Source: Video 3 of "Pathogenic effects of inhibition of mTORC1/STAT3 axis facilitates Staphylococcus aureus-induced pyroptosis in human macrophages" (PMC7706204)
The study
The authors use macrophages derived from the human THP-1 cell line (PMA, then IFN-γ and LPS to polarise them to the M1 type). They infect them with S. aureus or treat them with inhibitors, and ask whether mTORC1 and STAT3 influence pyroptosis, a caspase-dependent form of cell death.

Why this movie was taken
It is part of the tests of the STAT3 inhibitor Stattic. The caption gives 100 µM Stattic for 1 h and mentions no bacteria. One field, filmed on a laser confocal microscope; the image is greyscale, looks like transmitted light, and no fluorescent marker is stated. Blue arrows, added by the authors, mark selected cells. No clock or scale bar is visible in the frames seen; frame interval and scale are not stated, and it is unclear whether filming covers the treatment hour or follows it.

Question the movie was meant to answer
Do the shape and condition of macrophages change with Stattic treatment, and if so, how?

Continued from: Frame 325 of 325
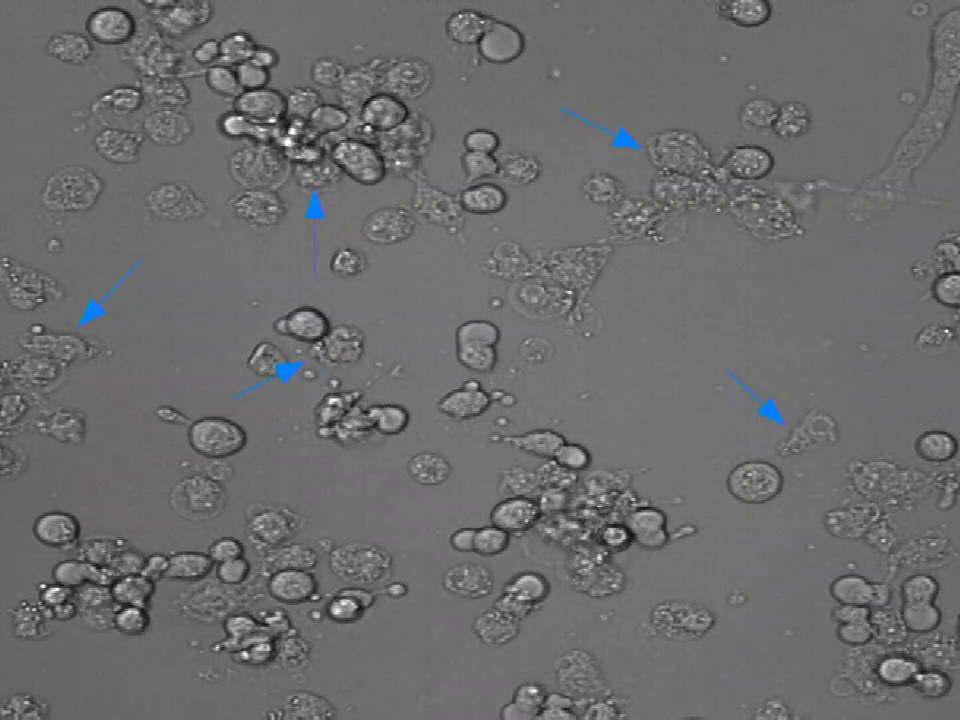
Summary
M1-polarised THP-1 macrophages hold their shape through adhesion and actin cortex, and their volume through an intact membrane and ion pumps. These controls failed cell by cell here. Times are frame numbers, as the interval is unknown; stored frames repeat, so the image changes only every two or three frames. At frame 1 most cells were refractile, some round and clustered, others spread or spindle-shaped, and a few pale granular bodies were probably already dead. Several early blebs (frame 10) were reabsorbed by frame 26, so cortical repair probably still worked. By frames 44–52 some cells had rounded, paled or lifted a thin envelope, and new lysis had begun. Swelling followed by envelope loss then spread, most clearly over frames 57–164, probably through water entry and then leakage or rupture. The right-hand arrowed spindle instead pulled in its process and lost its border by frame 124 without a visible balloon. From about frame 158, persistent blebbing became prominent among cells that still retained their contents. The central arrowed cell blebbed, merged its lobes and collapsed by frame 264. At frame 325, granular remnants lay beside many refractile, often lobed survivors.

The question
The movie answers partly. Under the stated Stattic treatment, macrophage shape and condition clearly deteriorate: cells retract processes and round (frames 27–124), swell and pale, lyse asynchronously (42–319) and bleb persistently (158–325). The central pair shows this best: both cells are compact at frame 109, the arrowed one is lobed at 239, and it is a granular remnant at 279. In the study's rapamycin movie, most macrophages keep their shape and processes and only a few swell, so filming alone is unlikely to explain the damage, but that is not an untreated control. The study's second Stattic movie already shows many blebbed cells in its first frame, so this one may start earlier in the response. The movie cannot show that Stattic, or STAT3 loss, is the cause: it has no timing and no marker of caspase or gasdermin activity, and a file mix-up remains possible. Ballooning lysis fits pyroptosis, but Stattic is thiol-reactive and also kills STAT3-null cells [PMC7948742], which could look the same.

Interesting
1. Lobes merge with the body before lysis in the central arrowed cell (merged 254, collapsed by 264), the upper-right pair's lobed cell (about 287, then 294) and a lower-left cell (about 299, then 319). Cortical constriction may fail before the membrane does. Confidence is moderate: the central arrowed cell itself survived an earlier merging at frame 26 by more than 200 frames. Test: film F-actin and myosin with a membrane-impermeant DNA dye.

2. Several lobes are smooth while the body stays granular, most strikingly on the cell near the top edge (frames 239–325) and at the top of the large upper cluster, where the body shrinks as the lobe grows (52–72). Residual cytoskeleton may hold organelles back while fluid cytosol enters. The pattern is clear, but the mechanism is a guess. Test: label mitochondria, cytosol and actin, and perturb actomyosin.

3. Some envelopes vanish between two images (frames 73–74 and 163–164), whereas other cells lose their contrast yet keep an outline to the end, such as the broad cell at the right of the lower-left cluster (204–325). Contents may leave with or without rupture; in pyroptosis, too, organelles can stay inside a retained membrane boundary [PMC10611922]. Confidence is high for the pattern, low for the mechanism. Test: add dyes of different sizes, and block rupture with glycine.

4. The long, flat cell at the upper-right margin keeps its outline throughout, though its lower end fades, while many neighbours die. It may be resistant, perhaps through strong adhesion, or already dead and stuck to the substrate. Confidence is high for persistence and low for viability. Test: use a viability dye from before treatment, and compare survival with spreading and thiol reserve.

